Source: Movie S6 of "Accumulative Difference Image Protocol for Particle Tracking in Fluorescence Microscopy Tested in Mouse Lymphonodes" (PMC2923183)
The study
The authors develop a particle-tracking algorithm for noisy fluorescence images that assumes little about target shape or type of motion, and test it on nanoparticles in cultured cells and on lymphocytes in lymph nodes.

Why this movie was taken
It compares tracks of one lymphocyte made by the new algorithm and by the commercial software Volocity. Labelled NK or T cells were injected into BALB/c mice whose dendritic cells express GFP; about 24 h later lymph nodes were removed, kept at 37°C in oxygenated solution and imaged by two-photon microscopy 50-200 µm deep. Lymphocytes are red; the dye and cell type are not stated for this movie. Green and blue lines are computed tracks drawn over the images, not fluorescence. The movie caption gives Volocity as green and the algorithm as blue, but the matching figure legend says the reverse. Single panel, 2D projection of a volume (10 planes, 5 µm apart). Volumes took 16-35 s in the study; exact interval and scale are not given here.

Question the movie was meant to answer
How do the lymphocytes behave over time, and how do the two computed tracks compare with each other and with the tracked cell?

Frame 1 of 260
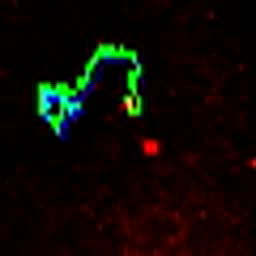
Transferred lymphocytes, either NK or T cells, are sitting inside an explanted lymph node about a day after entering the mouse. From other work, such cells crawl by amoeboid motion: actin pushes the front forward, myosin contracts the rear, and stromal cells, chemokines and contact with dendritic cells steer and speed them (PMC4865483). In a later study on similar explanted nodes, T cells averaged about 10 µm/min and unactivated NK cells were also highly motile (PMC5009809), so behaviour alone will not tell us which type this is. Warmth and oxygen matter because this crawling costs energy. The movie asks how one cell moves and whether two tracking methods recover the same path.

Labelled cells are sparse here. One compact, rounded lymphocyte shines strongly, a second lies partly under one end of the drawn tracks, and a third is cut off at the edge of the field. The second is probably the tracked cell at its start, though one frame cannot prove it. Roundness may mean a pause, but coarse sampling and projection would also hide a polarised shape. The dendritic cells and stroma cannot be made out.

Both tracks are already drawn, so they forecast movement rather than show it. They share an arched route ending in a tangled region, which predicts directed travel plus local wandering. They run slightly offset, and their software labels conflict between sources.

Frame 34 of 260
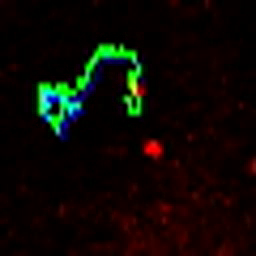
The tracked lymphocyte is crawling under its own power and makes a sharp U-turn. It leaves the free end of the drawn path, rounds the small hook toward its bright neighbour, lingers at the bend, then climbs the path's first straight stretch until about frame 31, where it turns back and has slid about half a cell diameter by the latest frame. This supports the earlier guess that it was the tracked cell at its start. The neighbour shifts far less, so tissue drift cannot explain the trip.

Such stop-and-turn motion probably reflects the cell losing one actin-rich front and building another, or following a branch in the stromal network. While the tracked cell is at its closest, around frames 13-20, the neighbour puts out a faint cap toward it and then draws it back. That could be a brief probe toward the passing cell or a chance protrusion. It does not clearly bridge the gap, so contact is not shown. Otherwise the neighbour stays compact until it broadens slightly at the end, so it may be arrested.

Both tracks fit this route broadly. The cell's signal can be followed through the drawn lines, but it covers both of them, so neither can be ranked yet.

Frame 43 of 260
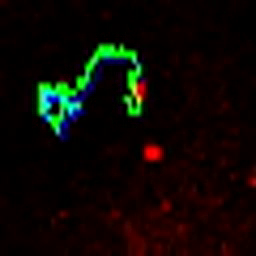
The tracked lymphocyte hesitates on the first straight stretch. It keeps slipping back toward the bend until about frame 40, by less than half its diameter, then pushes forward again while its body lengthens along the route and its total signal rises. That fits a new front forming with the rear still anchored, though part of the brightening may be a change of depth. Probably actin protrusion continues without one front having won. Adhesion to a dendritic cell or stromal fibre could also hold it, but neither can be seen.

The bright neighbour stays rounded, changes outline slightly and ends a fraction of a cell width farther from the tracked cell. The lymphocyte at the field edge fades, then a cell reappears farther along that edge, consistent with leaving and re-entering the volume, though it could be a different cell. These unequal shifts do not fit simple sideways drift alone.

The cell's body reaches from the brighter track to the outer side of the route, where the fainter track runs weakly, which still cannot rank the methods.

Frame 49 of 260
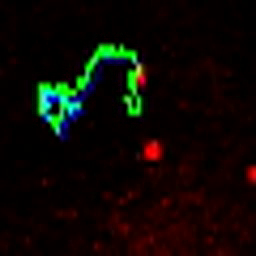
The tracked lymphocyte has ended its hesitation and is climbing the first straight stretch, away from the bend and its neighbour. It advances by about one cell diameter in steady same-direction steps, so one actin-rich front has probably won and the rear is being released. The lengthening seen earlier may have been the start of this. Its body narrows and tapers toward the direction of travel, the polarised outline expected of a lymphocyte with a leading front and a rear being pulled in by myosin.

The bright neighbour stays rounded and shifts only slightly the same way. The edge lymphocyte makes most of its shift early, then stays largely in place while the tracked cell keeps going. Some shared tissue movement is possible, but it cannot account for the whole advance.

The leading part overlaps the drawn route while the rest lies along its outer side. Both tracks capture the direction, but their accuracy cannot yet be compared.

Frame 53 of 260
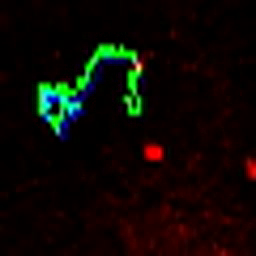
The tracked lymphocyte keeps climbing and has reached the corner where its route turns into the arch. Its trailing part withdraws from the straight stretch mostly in the first half of the interval, while faint signal appears ahead, around the corner. This fits one sustained actin front with the rear being pulled in behind it. The cell then slows, perhaps while reorienting. Its total signal falls by about half, and the lines cover little of it here, so it has probably thinned to enter the turn or moved partly out of the imaged depth.

The neighbour loses a faint cap on the side facing the tracked cell and looks flatter, its centre barely shifting the opposite way. The edge lymphocyte extends in the tracked cell's direction, but its other end stays behind, so shared drift does not explain these changes.

The rear's withdrawal exposes a pale, narrow part of the route where the two tracks nearly coincide, so this stretch favours neither.

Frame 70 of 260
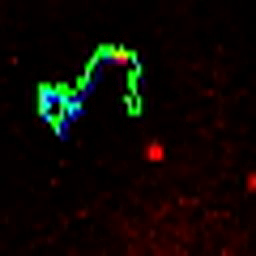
The tracked lymphocyte has turned the corner and moved onto the arch's top stretch, advancing a little over one cell diameter while its neighbour barely shifts. It first draws out thinly around the bend, with signal on both sides of the corner, advances most once past it, then slows while its body becomes larger and brighter. This fits a front turning into a new direction, perhaps along a stromal branch, with the body following and regathering. Return to the imaged depth could add to the brightening.

The edge lymphocyte stretches away from the edge, withdraws that extension, then rounds up and shifts the opposite way. Probably one protrusion failed and another front took over. The neighbour narrows but stays put.

The tracked cell now spans both tracks, lying between them, so neither is favoured.

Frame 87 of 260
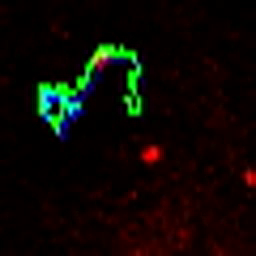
The tracked lymphocyte has crossed the rest of the arch's top and is turning into the descending limb, just over one cell diameter along. It makes one early step, creeps while its neighbour stays put, then extends faint signal around the corner before its main body follows. This repeats the first corner's front-then-body sequence, consistent with actin steering the new front and myosin probably bringing up the rear. A stromal branch could impose the bend, but none is visible.

The neighbour changes outline repeatedly without travelling, so its cortex is probably still active and it is unlikely to be dead. At the end it broadens toward the tangle's side, and its centre shifts about a quarter diameter with the new bulge. The edge lymphocyte barely moves then, so this looks like the neighbour's own protrusion and not tissue movement, and it is separate from the tracked cell's turn.

The cell's signal moves from straddling both tracks to mainly the brighter one, then straddles both again, so neither is consistently closer.

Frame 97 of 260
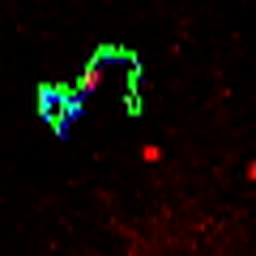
The tracked lymphocyte is now well established on the descending limb, having crawled just over one cell diameter with no reversal. It slows and broadens partway down, then makes its longest step at the end, which would suit adhesion or a tight space briefly holding the body before contraction releases it. One actin front has probably persisted, though neither its machinery nor any guiding fibre is visible.

The bright neighbour pushes out a blunt lobe toward the side where the tracks' tangle lies, keeps it for much of the interval, then withdraws it and ends rounded in nearly the same place. It can therefore protrude without translocating, perhaps because the lobe gained too little traction or its rear stayed anchored. My early "unhealthy" reading now looks unlikely. The edge lymphocyte does complete a move: it extends along the edge and its visible body follows. These different behaviours are not shared drift.

The tracked cell leans first toward the fainter track, then spans both, so the methods still cannot be ranked.

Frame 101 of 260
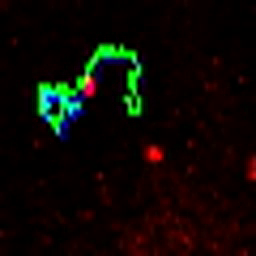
The tracked lymphocyte keeps crawling down the descending limb, advancing about half a cell diameter in small, same-direction steps. Its trailing side withdraws and uncovers the fainter track behind it, while its visible body becomes brighter and longer along the route. This suits a persistent actin front with the rear being drawn in, probably by myosin. The brightening could also mean that more of the cell has entered the imaged depth or emerged from under the lines.

The neighbour bulges on the side away from the tangle, rounds briefly, then bulges there again. Its centre shifts only about a fifth of a diameter, so its cortex probably remains active and its protruding side has changed, without clear crawling. The edge lymphocyte changes outline but makes no clear move.

The tracks now diverge: the cell's leading part lies mostly over the fainter one, while its rear still touches the brighter. This favours the fainter track locally, but a constant drawing offset could do the same.

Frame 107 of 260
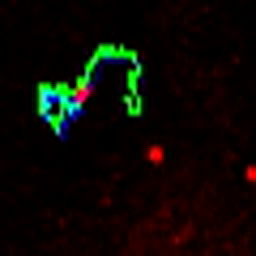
The tracked lymphocyte is turning off the descending limb toward the tangle, advancing a little over half a cell diameter. It first shortens and rounds with little travel, then extends along the new direction and the body follows, lengthening as it goes. Its total signal stays nearly steady throughout, so it probably stays within the imaged depth. This suits the old front losing its lead while actin builds a new one to the side, with myosin probably drawing in the rear.

The neighbour resorbs its bulge and stays rounded almost in place, again protruding without gaining ground. The edge lymphocyte starts stretched along the edge, then pulls in one end and gathers into a compact body at the other, probably by rear contraction.

The tracked cell briefly straddles both tracks, then lies mostly over the fainter one, which also emerges from its trailing end. That again favours the fainter track locally, but a constant offset remains possible.

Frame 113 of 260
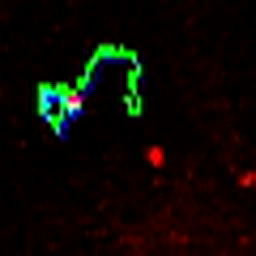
The tracked lymphocyte has entered the edge of the tangle and stopped advancing. It covers roughly half to three-quarters of a cell diameter early on, withdrawing from the end of the descending limb, then stays nearly in place. The actin front that carried it round the turn has probably weakened or met a competing front. A dendritic cell or stromal junction could also be holding it, but neither is visible. This may begin the local wandering the tangle predicts, though one pause cannot show that.

The neighbour grows a short taper on the side away from the tracks while its centre barely shifts, again protruding without travelling. The edge lymphocyte starts compact, then stretches obliquely into the field and dims, mostly after the tracked cell has stopped, so drift cannot explain both moves. The dimming could mean thinning or a depth change.

The cell's signal now mixes with both tracks where they nearly coincide, so the fainter one's local advantage is not sustained here.

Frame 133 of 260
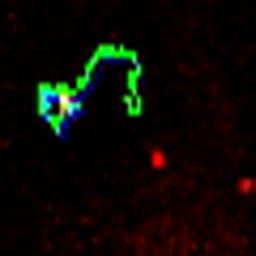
The tracked lymphocyte's stop at the tangle was only a pause. It creeps a little over half a cell diameter inward during the first half of the interval, holds almost still at the junction, then extends faint signal along the tangle's inner side, at an angle to its earlier heading. This suits a renewed actin front that stalls while another forms to the side. The short advance and change of heading give some support to local wandering, perhaps in search of a contact, but no partner is visible.

The neighbour changes outline and ends narrow and tapered with only a small shift. The edge lymphocyte withdraws its oblique extension and rounds up, probably by cortical contraction. Both shift slightly the same way midway, so mild tissue drift is possible, but the tracked cell does not follow then and extends later, while they stay put.

The tracked cell first leans onto the brighter track, then mixes with both where they overlap. Neither method is consistently closer.

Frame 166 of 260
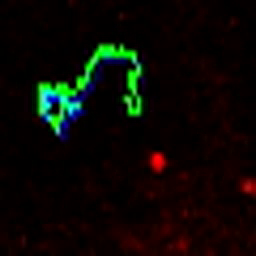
The tracked lymphocyte leaves the junction, crawls about two cell diameters to the tangle's pointed tip, and then vanishes. It does not go straight. Its body first pushes obliquely toward the short spur beside the junction, until about frame 139, and only then bends back onto the tangle's inner side and runs down it. Probably two fronts competed and the one along the inner side won. The cell slows at the tip, its signal falls from about frame 150, and nothing clear remains by about frame 160. It most likely crawled above or below the imaged planes, perhaps along a stromal branch. Thinning, dye loss or death is possible, but the other two lymphocytes stay bright, which argues against general bleaching or loss of focus.

The neighbour broadens toward the tangle, then elongates across that direction, but shifts only slightly: an active cortex without sustained travel. The edge lymphocyte also stays nearly in place, so drift does not explain the trip.

The tracked cell straddles both tracks to the tip, favouring neither. The tangle's far side has not visibly been visited, so the tracks predict a reappearance there, by this cell or one linked to it.

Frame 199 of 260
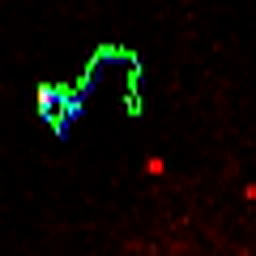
The tracked lymphocyte, or one the tracks link to it, is back and crawling up the tangle's far side, as predicted. After an absence of about 15-20 frames, dim signal appears inside the tangle around frames 176-181, roughly one cell diameter from where the cell vanished, and it brightens at the lower outer corner by frame 184. The cell then moves a little over another diameter along the far side and ends bright near the top. Dim signal first, then a bright body next to it, is what a cell rising back into the imaged planes would give, probably led by a renewed actin front. In the caption of another movie of this cell, the authors also read the gap as a probable exit from the imaged volume. Dye loss or death now looks unlikely, but a second cell remains possible because the path out of view was not seen.

The neighbour pulls in its elongated outline and rounds up, probably by cortical contraction. It and the edge lymphocyte shift slightly the opposite way to the tracked cell, so drift does not carry the climb.

Both tracks bridge the gap, and the cell mixes with both where they nearly coincide, favouring neither. Shared linking shows agreement, not proof of identity.

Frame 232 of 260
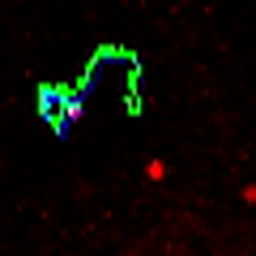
The tracked lymphocyte turns off the far side and crawls back across the tangle, nearly closing a loop, which is the clearest support so far for local wandering. It crosses in modest, steady steps, bends at the junction it visited earlier, makes its longest step there, then slows on a short spur pointing away from the tangle, a little over two cell diameters along in all. This suits one actin front persisting across the tangle and being redirected at the junction. Stromal branches could impose this looping, or a nearby dendritic cell could draw it in, but neither is visible. The crossing can be followed continuously, although identity across the earlier gap stays unproven.

The neighbour changes outline, then lengthens and shifts about a quarter diameter. The edge lymphocyte mainly reshapes, so drift cannot explain the crossing.

The cell mixes with both tracks while crossing, then lies more over the fainter one on the spur. That is another local advantage, but a constant offset could still produce it.

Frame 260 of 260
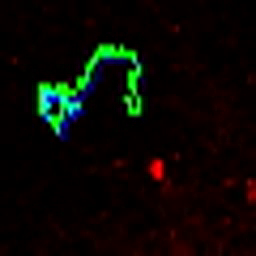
The tracked lymphocyte stops at the end of the spur, then backs up as it fades. From about frame 236 its dimming signal retraces close to one cell diameter to the junction, where a weak trace lingers until about frame 251 before it is lost. It does not return before the movie ends. Having dipped out of view once already, it has probably turned round and crawled out of the imaged depth again. Death or dye loss remains possible, but the bright neighbour argues against general bleaching or loss of focus.

The neighbour rounds up, then lengthens at the end with little net travel, so its cortex probably remains active without productive traction. The edge lymphocyte draws toward the field edge and narrows, probably crawling partly out of view. Their different behaviours again argue against shared drift.

The spur is the last bright place the cell visits and both tracks include it, but the finished drawing does not show whether either follows the fading return to the junction. The fainter track sits to the same side of the brighter one along much of the route, suggesting a near-constant offset. The methods agree on directed travel followed by local looping, but this movie cannot rank them.

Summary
Lymphocytes in a lymph node search by amoeboid crawling; from other work, actin extends the front, myosin retracts the rear, and stroma, dendritic cells and chemokines guide them (PMC4865483). None of that machinery is labelled here. The interval is unknown, so times are frame numbers.

The tracked lymphocyte made a U-turn and climbed until about frame 31, slipped back until about 40, then climbed again and reached the arch's first corner by 53. It crossed the top by 87 and descended by 101 without clear reversal. After pausing at the tangle (113-133), it pushed toward the spur, turned down the inner side to the pointed tip, and was lost by about 160. A cell, probably the same one, showed dimly from about 176, climbed the far side by 199, crossed back to the spur by 232, then retraced toward the junction while fading, lost after about 251.

The unlabelled background slides slowly the same way through the movie by slightly more than a cell diameter. The bright neighbour's net displacement is about the same, so it hardly travels within the tissue although it reshapes repeatedly. This drift is far too slow to produce the tracked cell's turns.

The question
The movie answers this partly. The lymphocytes behave differently: the tracked cell alternates directed crawling, slips, pauses and turns (frames 1-133), then probably wanders locally (133-251), while the neighbour mainly changes shape. Both tracks recover the same overall route, bridge the disappearance between about 160 and 176, and include the spur where the cell is last bright.

The movie does not show which is more accurate. The cell's signal shows through the lines, so its centre can be followed. On average it lies within about a fifth of a diameter of either track. The clear difference is on the descending limb (about 88-110), where the brighter track is off by nearly half a diameter and the fainter one is not. The brighter track is displaced to the same side of the cell along the whole route, so a drawing offset explains this as well as a tracking error. The authors' single-track movie of the same cell, placed by the neighbour's position, lies nearer the fainter track, which tentatively supports the movie caption's labels over the legend's; its coarse pixels leave this open, and its track's shape alone fits both. Identity across the gap is unproven.

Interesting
1. At corners (frames 53-70 and 87), faint signal precedes the main body, and at the first the cell's total signal falls by about half and then recovers. It may thin while building a new front or squeezing through a narrow space, or dip in depth. Confidence is moderate for the sequence, low for the cause. Test with full volumes, an actin reporter and labelled stroma.

2. The neighbour protrudes without sustained crawling (frames 97-133), and early on it extends a faint cap toward the tracked cell as that cell passes (13-20). It could be held by a dendritic cell or lack traction; in other work, surrounding cells can also jostle a lymphocyte that is not crawling (PMC4865483). I am confident of the reshaping, not its cause. Image the dendritic-cell GFP alongside it, and block integrins or chemokine receptors.

3. The tracked cell loops back to the junction (133-232), perhaps searching locally or following branched stroma. After allowing for tissue drift it still passes within a fraction of a diameter of its earlier stop in the imaged plane, so the return is probably real if it is the same cell, though depth is hidden by projection. Compare turns with fibres and dendritic cells in three dimensions, over many cells.

